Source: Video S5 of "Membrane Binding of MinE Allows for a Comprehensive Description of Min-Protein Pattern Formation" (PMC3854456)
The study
The authors model how the E. coli proteins MinD and MinE, which bind to and leave the cell membrane and help select the division site, become distributed in space and time. They compare the calculations with fluorescence microscopy of living cells.

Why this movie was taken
It is an experimental recording made to compare with the model for cells of different lengths. Living E. coli (strain JS964 with a plasmid encoding MinE and GFP-MinD under the lac promoter, induced with IPTG) were imaged on an agar pad at 30°C by confocal microscopy. Green is MinD-GFP; MinE is not labelled. Two recordings are side by side, both labelled MinD-GFP, at different magnifications; each scale bar is 3 µm. Each panel has its own clock in seconds: left about 5 to 332 s, right about 5 to 273 s. The methods give one frame every 3 s, but the two clocks advance at different rates. Other cells are visible in the right panel.

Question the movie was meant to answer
How is MinD distributed along the cells, and how, if at all, does this distribution change over time in each panel?

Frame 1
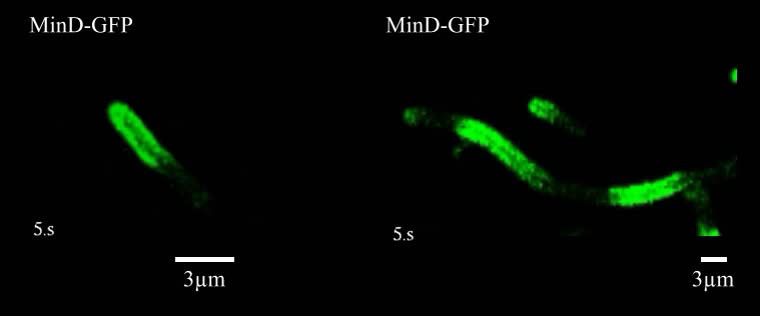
MinD is an ATPase that, with ATP bound, dimerises and inserts into the inner membrane, where it recruits more MinD. MinE binds this MinD, triggers ATP hydrolysis and releases it. The freed MinD must exchange nucleotide while diffusing through the cytoplasm before it can rebind. In other work this cycle makes MinD alternate between the poles of normal-length cells; in filaments it gives either fixed zones that alternate in place or, where MinE is low relative to MinD, one-way travelling waves (PMC12263437). MinC normally uses the MinD minimum to leave midcell open for FtsZ. JS964 is known to lack the chromosomal min genes and the plasmid supplies only MinD and MinE, so MinC is probably missing. The recordings ask how cell length shapes MinD's distribution; MinE's part must be inferred.

At this moment MinD is strongly polarised in the left cell, a little over 7 µm long. It occupies one pole and about half the length, and the brighter sides fit membrane binding, while the other end is nearly empty. In the right panel, a much longer filament, or possibly a chain of cells, holds two MinD zones 8–10 µm long, separated by a depleted stretch, with weak signal at its far tip. A shorter neighbour has a single polar zone; its own scale bar also makes it about 7 µm long, but the bacteria there look nearly twice as wide as the left cell, so that scale may be too large. One frame cannot show whether these zones are stationary, oscillating or travelling.

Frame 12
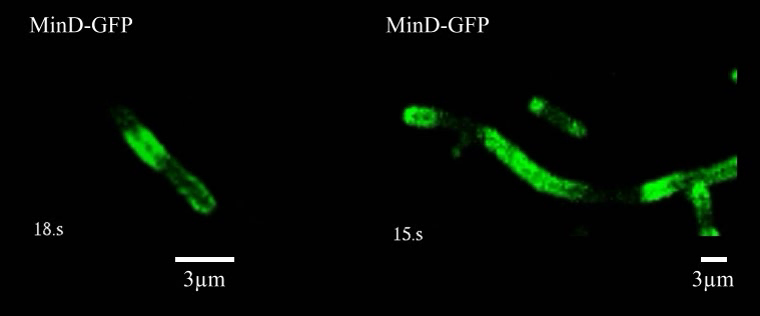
MinD is redistributing by dissociation and rebinding, not by cell movement. Over 13 s the left cell empties its old pole while the opposite pole gains an outlined, membrane-like coat. The emptying runs from the pole inward: the zone's midcell edge holds its place, leaving a bright stretch about 2 µm long next to midcell. A pole-to-pole oscillator would instead lose MinD from the midcell edge and retreat toward the pole, which the short neighbour does show, its zone shrinking to a polar cap as its other end gains MinD. The left cell's zone has thus begun to leave its pole, the way a travelling band would. Unlabelled MinE probably strips MinD at each receding edge.

In the filament, the central zone shifts along the axis over 10 s: its rear edge recedes roughly 3 µm (about 0.3 µm/s) and its front advances 4–5 µm. The leading zone's rear recedes as fast, but its front stays fixed; separate MinD gathers beyond a dim gap ahead of it. At the tip, the weak signal of 5 s grows into a new zone. This favours a travelling wave, in which MinD released at the rear rebinds ahead, over fixed zones alternating in place, but one short interval cannot settle it.

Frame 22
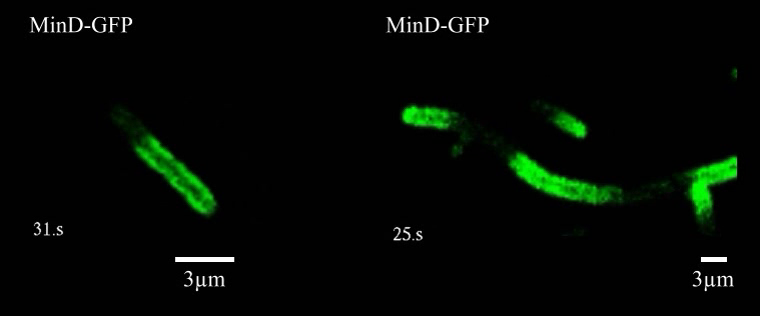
MinD in the left cell keeps moving from one half toward the other. By 31 s the bright stretch near midcell has merged with the coat at the newly filled pole into one membrane-outlined zone almost 5 µm long. The zone's rear edge has crept about 1 µm in the same direction as before, so MinE-driven release probably advances steadily from the emptied side, while rebinding ahead has coated the far half almost all at once. The short neighbour switches: its old polar cap vanishes as MinD collects at the other end.

In the filament, the central zone keeps travelling. Its rear recedes about 4–5 µm in 10 s and its front advances nearly as far, while the zone behind lengthens but stays anchored at the tip. Continuous dissociation behind and rebinding ahead now explain this better than fixed alternating zones. The leading zone instead shrinks against a stationary front edge and disappears, as a wave would at the end of its track. The dim gap separating it from the MinD beyond could be a pole or septum.

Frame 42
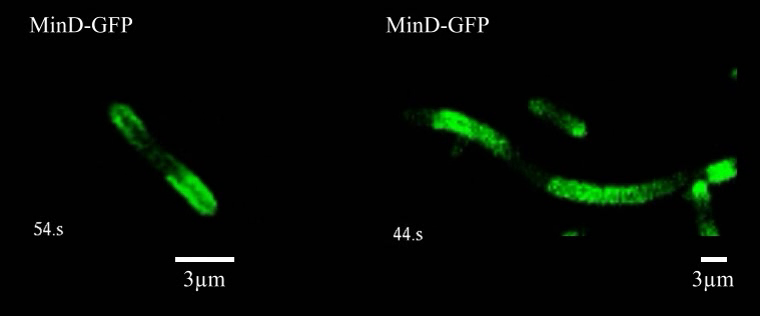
MinD in the left cell is travelling one way, not starting back. From 31 to 54 s the zone's rear edge moves another 2 µm or so in the direction it has kept since leaving the first pole, and it is now well past midcell at about 0.1 µm/s. Meanwhile that first pole, now nearly free of MinD, begins a new zone, faint at 46 s and membrane-outlined by 54 s. Emptying of the first pole from its tip inward and shrinking of the zone toward the second pole are therefore two stages of one passing wave. MinE probably gathers at the receding edge, and released MinD rebinds where MinE is scarce. The short neighbour behaves differently: it switches back after about 30 s, each zone staying in its own half.

The filament's tip zone lets go of the pole. Its front extends first, then the tip empties from about 35 s, and the zone moves off behind the central one, which travels about 5–6 µm in 19 s (roughly 0.3 µm/s). The tip thus launches successive zones in one direction, strengthening the travelling-wave reading. Beyond the gap, MinD also recedes from its near side, in the same direction.

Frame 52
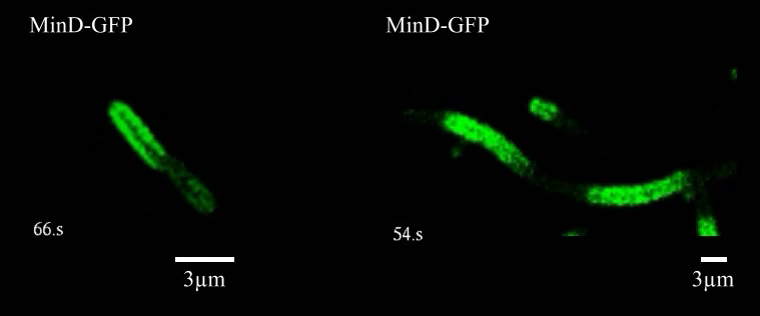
MinD in the left cell finishes one passage of the wave and returns to the 5 s pattern at 66 s, so a cycle takes at least 60 s. The new zone at the starting pole lengthens from about 2 to 4 µm and reaches midcell. The old zone has been driven into the far pole: its rear edge advances to leave roughly 2 µm, and after about 62 s this stretch fades together rather than shrinking to a tip, probably as MinE has spread through it and rebinding no longer keeps pace. The short neighbour finishes its switch.

In the filament, the central zone's rear advances about 4–5 µm in 10 s, while its front fills in and brightens against the dim gap where the leading zone died. MinD beyond that gap withdraws from it and disappears rather than merging with the arriving zone, favouring a pole or septum there. The zone behind stretches, its front advancing about 2–3 µm and its rear only 1–1.5 µm, and no new tip zone has formed. The crossing cell shifts MinD between its own ends, so the bright spot near the gap was probably its pole.

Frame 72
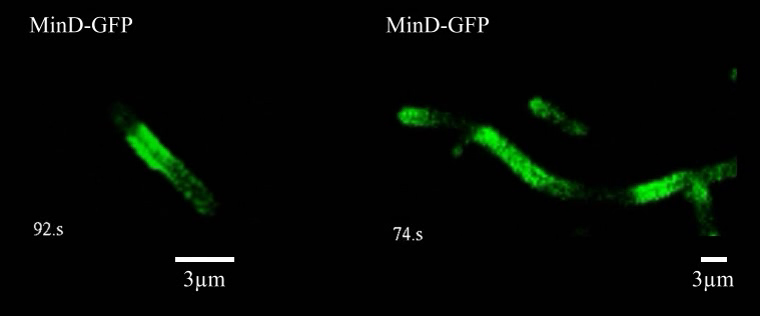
MinD in the left cell launches its next wave from the same pole. The zone first extends slightly past midcell, then leaves that pole rapidly between 87 and 92 s, while a faint membrane outline forms over the opposite end. The pole again empties from its tip inward and leaves a bright stretch near midcell, about 74 s after it did so before. No zone has ever retreated back to this pole, so MinD flow has kept one direction. Why this end is the source is unknown; locally stronger MinE action is one possibility.

In the filament, a new tip zone starts at about 64 s, roughly 60 s after the weak tip signal seen at 5 s, and grows to nearly 4 µm. The zone ahead travels: its front advances about 5–6 µm in 20 s and its rear 4 µm. The end zone halves to about 6 µm as its rear advances against a stationary front, and MinD appears beyond the gap late, around 74 s. Birth at one end and collapse at the other thus repeat, supporting a directional wave. The neighbour is switching again, with MinD at both ends.

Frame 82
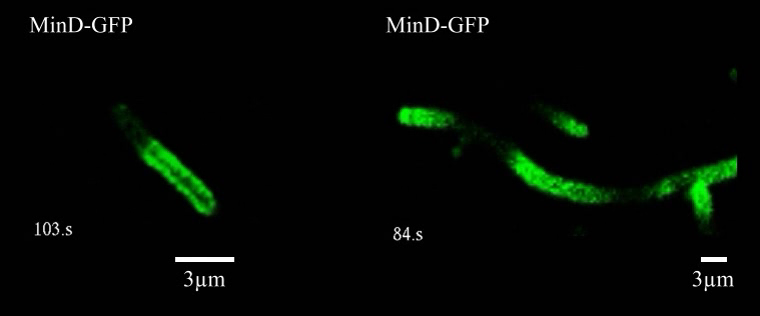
MinD continues across the left cell, driven by release at the emptied side and rebinding ahead. The bright stretch near midcell evens out into a membrane-outlined zone reaching the far pole, and its rear edge moves about 1 µm onward. The far half gains its coat almost all at once, within about 10 s, so the front jumps while the rear creeps. This matches the 31 s pattern, so the period is about 72 s. Only weak MinD is left at the starting pole.

In the filament, MinD repeats its directional sequence. The tip zone stays anchored but grows from nearly 4 to about 6–7 µm. The central zone's rear weakens, then re-forms as a sharp edge about 5 µm further on, while its front advances 4–5 µm. The end zone collapses to a faint remnant as MinD beyond it brightens. That is the order expected if the wave continues past the gap, so the two regions may share cytoplasm, though separate oscillators remain possible. The short neighbour finishes switching poles, with switches about 30 s apart.

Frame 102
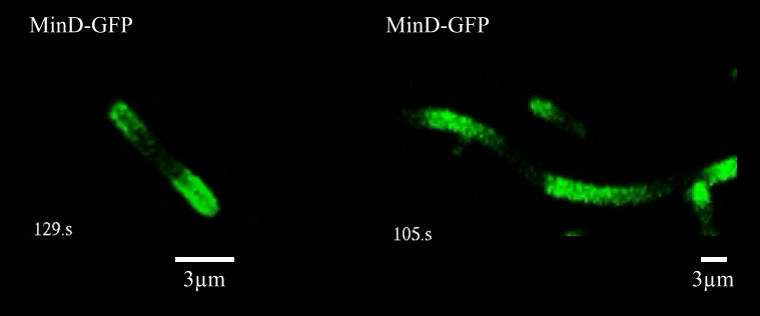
MinD in the left cell is driven on toward the far pole as the next zone forms behind it. The rear edge of the zone advances about 2 µm, past midcell, as MinE probably releases MinD there, leaving about 3 µm of coat by 129 s. The starting pole refills late, faint at 120 s and clearly outlined by 125 s. This repeats the 46–54 s sequence, supporting a period of 72–75 s. The edge has now moved in a single direction through a second cycle, a diagonal path through cell and time rather than two halves swapping. The short neighbour switches abruptly at 102–105 s, keeping its roughly 30 s half-period and its fixed midcell minimum.

In the filament, the tip launches another zone. Its front extends while the pole stays coated until about 98 s; then the tip empties within 7 s and the zone leaves, about 60–65 s after the last. The central zone translates about 5 µm in 21 s, rear and front together (0.25 µm/s), after the end zone's last remnant vanished by 87 s. Travel without fixed nodes again favours a directional wave.

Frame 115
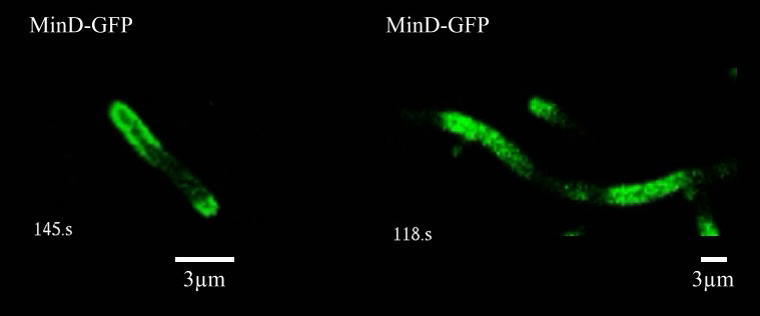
MinD in the left cell is being pushed into the far pole at the end of the second passage. The new coat at the starting pole lengthens to over 3 µm, sharply outlining the membrane, while the old zone's rear edge advances steadily, about 0.1 µm/s, and shortens it from about 2.6 µm to a cap of roughly 1 µm, probably as MinE-driven release outpaces rebinding. In the first cycle the last 2 µm faded together; here the edge runs almost to the tip, so the wave is smoother and the cap lingers later. The crossing cell loses its cap near the gap by 116 s as MinD collects at its other end.

In the filament, the central zone fills in against the gap, as at 54 s, a repeat about 64 s later. Its front advances about 5 µm, while its rear weakens and then re-forms abruptly about 7 µm ahead, leaving a fading remnant. The zone behind stretches, its front advancing about 5 µm and its rear 2 µm, and the tip stays nearly empty. MinD beyond the gap recedes from it and fades as the zone arrives; this doesn't settle whether they share cytoplasm.

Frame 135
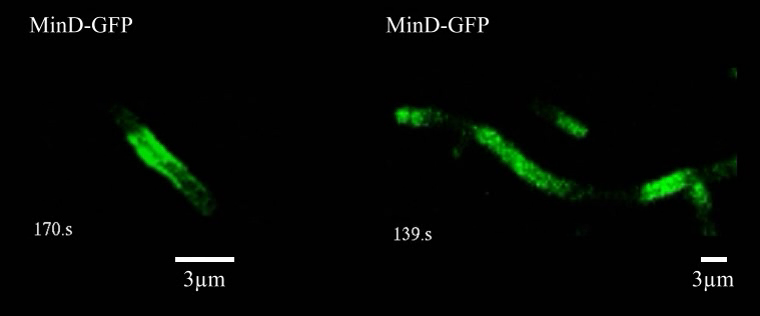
MinD in the left cell sets off on a third passage, with the cap at the far pole gone by about 154 s. The zone at the starting pole first lengthens past midcell. Between 161 and 166 s that pole empties from its tip inward, leaving a strong stretch near midcell while MinD faintly outlines the far end. This is about 74 s after the previous launch, so the late cap did not delay it. The same pole has now launched three times and received none, which makes a travelling wave with a stable source the best reading, though what sets its direction remains unknown.

In the filament, the tip nucleates another zone at about 125 s, roughly 60 s after the last, once the zone ahead has left about 6 µm nearly empty. Probably MinE has thinned there enough for reactivated MinD to bind. The zone ahead moves 4–5 µm, its rear slow at first and faster after 131 s. The end zone shrinks to about 6 µm against its fixed front, and MinD beyond the gap returns late, as at 74 s. The short neighbour switches at 131–136 s, keeping its 30 s half-period.

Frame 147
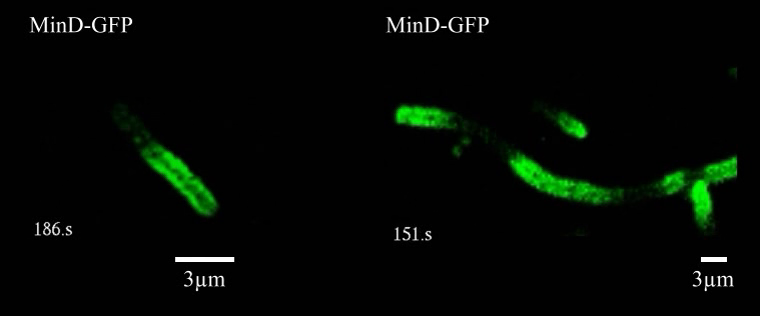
MinD covers the second half of the left cell on its third passage, again by release at the rear and rebinding ahead. The bright stretch near midcell spreads into an even, membrane-outlined zone reaching the far pole by about 181 s, and its rear edge has moved about 1–1.5 µm onward. This matches the 31 and 103 s states, supporting a stable period of 72–75 s.

In the filament, the tip zone stays anchored and grows from about 4 to 7 µm. The central zone's front advances steadily by about 5 µm, but its rear holds until 143 s, then loses a long stretch within about 4 s and re-forms about 5 µm ahead. The wave's rear thus moves in steps, so speeds taken over longer intervals are averages; MinE probably accumulates there before MinD is released cooperatively. The end zone shrinks from about 6 to 3 µm and dims while MinD beyond the gap brightens, a third repeat of that order. The crossing cell meanwhile gathers MinD at its pole near the gap.

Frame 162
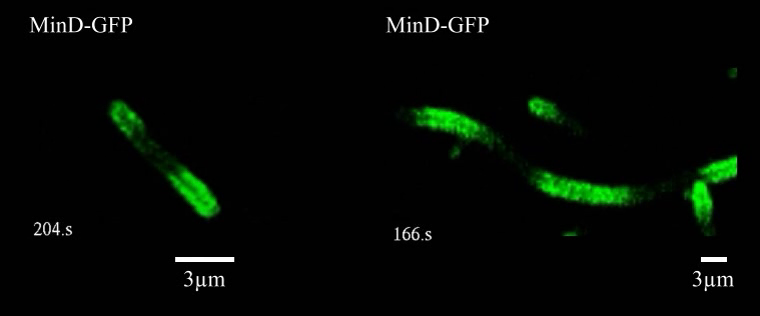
MinD in the left cell passes midcell on its third crossing while the starting pole begins a fourth zone. The zone's rear edge advances almost 2 µm, probably through MinE-driven release, leaving about 3 µm of coat against the far pole. The starting tip is faint at 192 s and membrane-outlined by 198–200 s, then grows to about 2 µm. First refilling at about 46, 120 and 192 s fits the 72–75 s period, and each new zone is born while the last is still on its way, as in a wave train.

In the filament, the tip launches a third zone about 60 s after the last. MinD thins just inside the pole at 156 s, leaving a small cap that has almost gone by 161 s. The zone's front then advances 4–5 µm and its rear about 2–3 µm, so it lengthens as it departs. The central zone moves about 3–4 µm at its rear and slightly less at its front (0.2–0.25 µm/s), this time without a rear step. The end zone's remnant vanishes by 156 s, about 70 s after its predecessor, while MinD beyond the gap stays bright. The short neighbour holds MinD at both ends for several seconds before finishing its switch by 166 s.

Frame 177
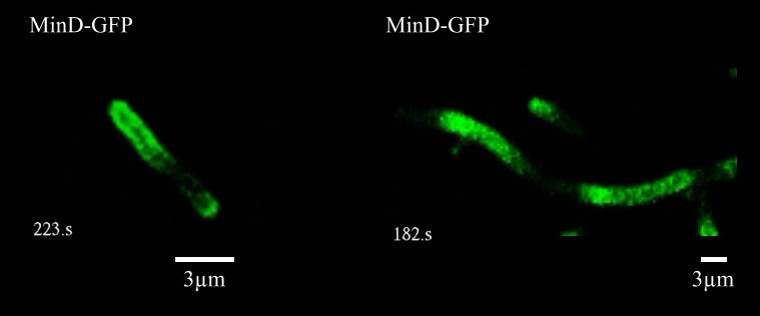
MinD ends its third crossing of the left cell against the far pole. The new zone at the starting pole lengthens from about 2 to 4 µm and reaches midcell, while the old coat shrinks as its rear edge runs toward the tip, leaving a dimming cap of roughly 1 µm. The cap is again the last to go, about 70 s after its counterpart faded near 150 s, so the wave repeats stably.

In the filament, the central zone fills in against the gap, about 64 s after the last time. A weak, membrane-outlined coat forms ahead of a sharp edge by 172–174 s. The rear then jumps about 3 µm within 3 s as the coat ahead strengthens, fitting abrupt, probably MinE-driven release feeding rebinding downstream. Both zones end up brightest just inside their rears, as expected if older coat lies behind newer binding. The zone behind stretches, front about 5 µm and rear 3 µm. MinD beyond the gap fades from 177 s as the zone arrives, as before. The crossing cell loses its cap near the gap by 177 s, about 60 s after its last loss there.

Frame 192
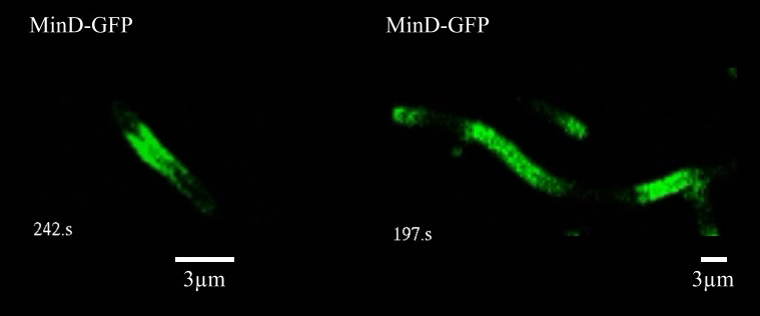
MinD in the left cell is launched on its fourth passage. The last cap at the far pole disappears abruptly between 226 and 229 s, and the new zone holds the starting pole until about 233 s. That pole then thins and empties by 242 s, again from its tip inward, leaving a strong stretch near midcell while a faint membrane outline extends toward the far pole. The fourth launch, about 76 s after the third, shows that the direction of travel is stable.

In the filament, the tip nucleates another zone at about 187–190 s, some 62 s after the last, and it reaches 3–4 µm. The tip itself now lies about 1 µm further out than at the start while the neighbour has not moved, so the filament is probably elongating. The zone ahead lengthens, its front advancing about 5 µm and its rear 3–4 µm. The end zone halves to about 6–7 µm against a nearly fixed front. Its rear loses about 3 µm between 187 and 190 s, then slows, again suggesting cooperative, probably MinE-driven release. MinD beyond the gap is nearly gone by 187–190 s, with only a trace at 197 s. The crossing cell regains MinD near the gap, and the short neighbour switches after pausing with MinD at both ends.

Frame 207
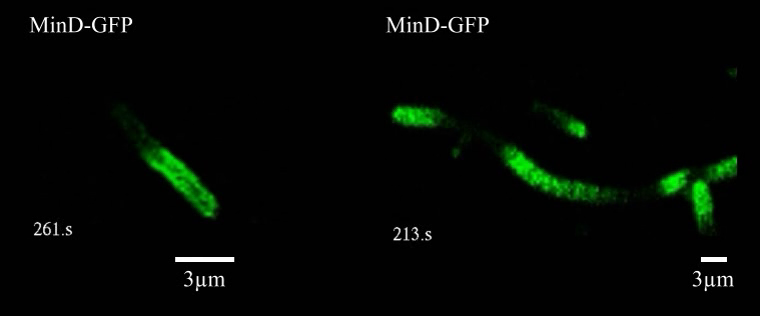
MinD in the left cell coats the far half on its fourth passage, as release at the emptied side feeds rebinding ahead. The stretch near midcell is still the brightest part until about 250 s, while a membrane outline strengthens in front of it. By 255–261 s the coat is nearly even up to the far pole, and its rear edge has advanced about 1.5 µm, still in the one direction. This matches the states near 103 and 181 s, so the period is 72–77 s.

In the filament, the tip zone stays anchored and grows from about 4 to 6 µm. The central zone's front advances 4–5 µm. Its rear pauses at 200–205 s, then jumps about 2.5 µm by 208 s, another step that suggests cooperative, probably MinE-driven release. The end zone halves to about 3.5 µm as MinD beyond the gap brightens from about 203 s, as in earlier cycles. The crossing cell empties its far end by 203 s and gathers MinD near the gap. The short neighbour retreats to a polar cap while its other end begins refilling.

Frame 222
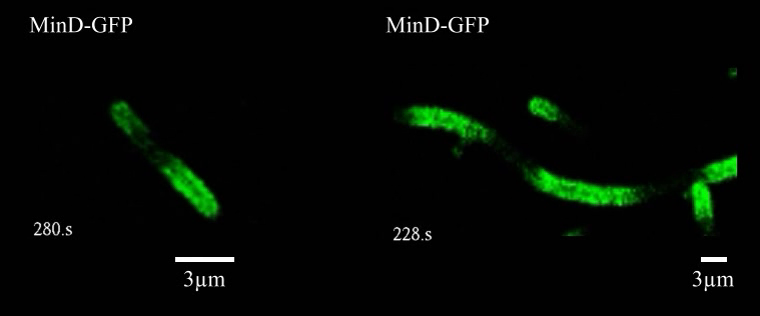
MinD in the left cell nears midcell with its rear edge while the starting pole begins a fifth zone. The edge advances about 1 µm toward the far pole, probably as MinE-driven release outpaces rebinding there. The starting tip, faint at 268–271 s, carries about 2 µm of membrane-outlined coat by 280 s. First refilling comes about 76 s after the 192 s one, in line with the 72–77 s period.

In the filament, the end zone's last remnant disappears abruptly between 215 and 218 s, about 62 s after its predecessor, while MinD beyond the gap stays bright. Rapid collapse of a short zone again suggests cooperative release. The central zone moves about 4 µm (roughly 0.28 µm/s), its rear gradual this time and its forward half brightening, as expected if released MinD rebinds ahead. The tip zone's front advances 5–6 µm before the pole starts thinning between 225 and 228 s, beginning another launch. The short neighbour switches at 221–223 s, keeping its roughly 30 s half-period.

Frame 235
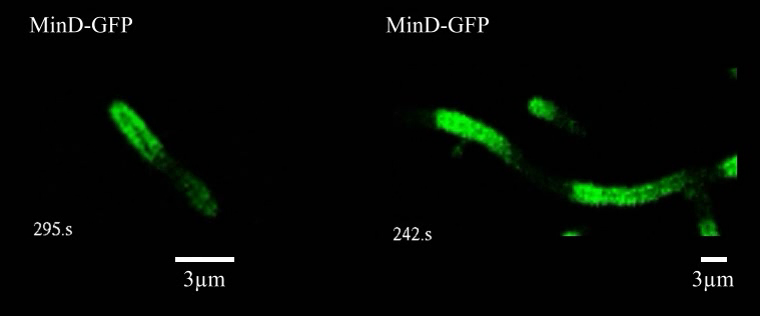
MinD ends its fourth crossing of the left cell, as MinE-driven release outpaces rebinding near the far pole and freed MinD feeds the new zone at the starting pole. That membrane-outlined coat lengthens from about 2 to nearly 4 µm. The old zone's rear edge first advances about 1.5 µm, then after 290 s the zone dims almost throughout, leaving roughly 2 µm of faint coat instead of a short bright cap, much as at 62–66 s. MinD can therefore leave the last stretch together, perhaps because MinE has spread through it.

In the filament, the tip finishes a launch, emptying by about 232–235 s, some 65 s after the last. The departing zone moves about 3 µm front and rear, and sharpens and brightens at its rear. The central zone's rear advances about 5 µm while weaker coat fills in toward the gap, 60 s after the last time, and MinD beyond recedes from about 235 s as the zone arrives. The crossing cell loses its cap near the gap by 240 s, keeping its roughly 60 s period.

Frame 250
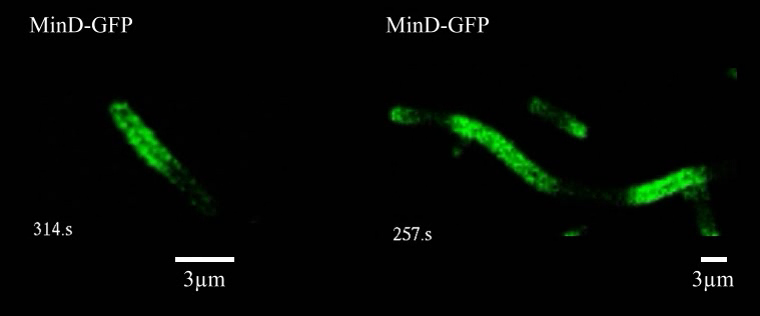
MinD in the left cell starts a fifth passage. The last faint coat at the far pole fades diffusely by about 301 s, with no bright cap, and the new zone lengthens past midcell with a sharp membrane outline until about 308 s. By 314 s the starting pole is thinning at its tip while the part near midcell stays bright and weak MinD spreads toward the far end. This looks like the fifth launch from the same pole, about 75 s after the fourth.

In the filament, the tip nucleates another zone at about 250 s, some 60 s after the last, and it reaches 2–3.5 µm. The zone ahead stretches, its front advancing 5–6 µm and its rear about 2 µm. The end zone's rear creeps about 2 µm, then a 4 µm stretch dims at 252 s and is almost lost by 254 s, leaving a sharp new edge. Such collective loss again suggests cooperative, probably MinE-driven release. MinD beyond the gap is gone by 250 s. The end zone's front now lies about 2 µm further out than in the first cycles and reaches the crossing cell, so the filament is probably lengthening at this end too. The short neighbour holds MinD at both ends around 252–254 s before switching.

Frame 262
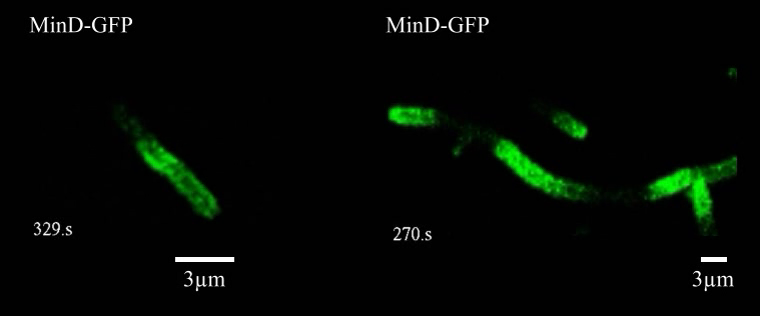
MinD crosses the left cell's middle on its fifth passage, confirming the fifth launch. The starting pole loses most of its coat between 316 and 321 s, leaving a bright stretch near midcell, while membrane-outlined coat strengthens toward the far pole and is nearly even by 329 s. This matches the state near 255 s, so the 72–77 s period holds.

In the filament, the tip zone stays anchored and grows from about 3 to 5–6 µm. The central zone's front advances 2–3 µm; its rear stalls until 261 s, then recedes about 5 µm in 9 s without a jump. Probably MinE-driven release can accelerate smoothly as well as in steps. The end zone shortens as MinD beyond the gap returns from 263–265 s, about 60 s after its last return.

Overall, both the left cell and the filament send MinD zones one way, the left cell nearly one zone at a time and the filament several. Only the short neighbour and the crossing cell swap MinD between fixed ends. Cell length alone therefore may not decide the pattern; in other work a low ratio of MinE to MinD favours travelling waves (PMC12263437).

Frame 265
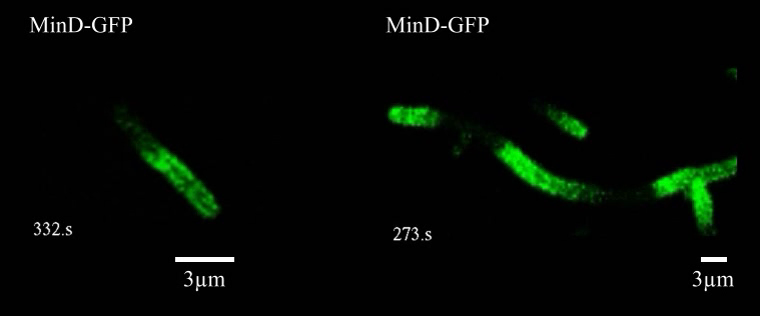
MinD in the left cell is still on its fifth passage. The bright stretch near midcell dims and the zone's rear edge moves roughly 0.4 µm onward, while the membrane-outlined coat toward the far pole brightens slightly. This fits MinE-driven release at the rear feeding rebinding ahead.

In the filament, the end zone's rear recedes about 0.7 µm, but its forward half also dims within these 3 s, leaving the brightest MinD just behind. MinD beyond the gap brightens at the same time, making the signal nearly continuous across it. That could mean a wave passing between connected compartments, but the end zone now reaches the crossing cell, which is filling with MinD itself and can hide a boundary. The tip zone stays anchored and the central zone's front creeps on.

The crossing cell extends its coat about 1 µm toward its far end, and the short neighbour's zone lengthens away from its occupied pole. The recording therefore ends with both patterns still running: one-way zones in the left cell and the filament, and exchange between fixed ends in the short neighbour and the crossing cell.

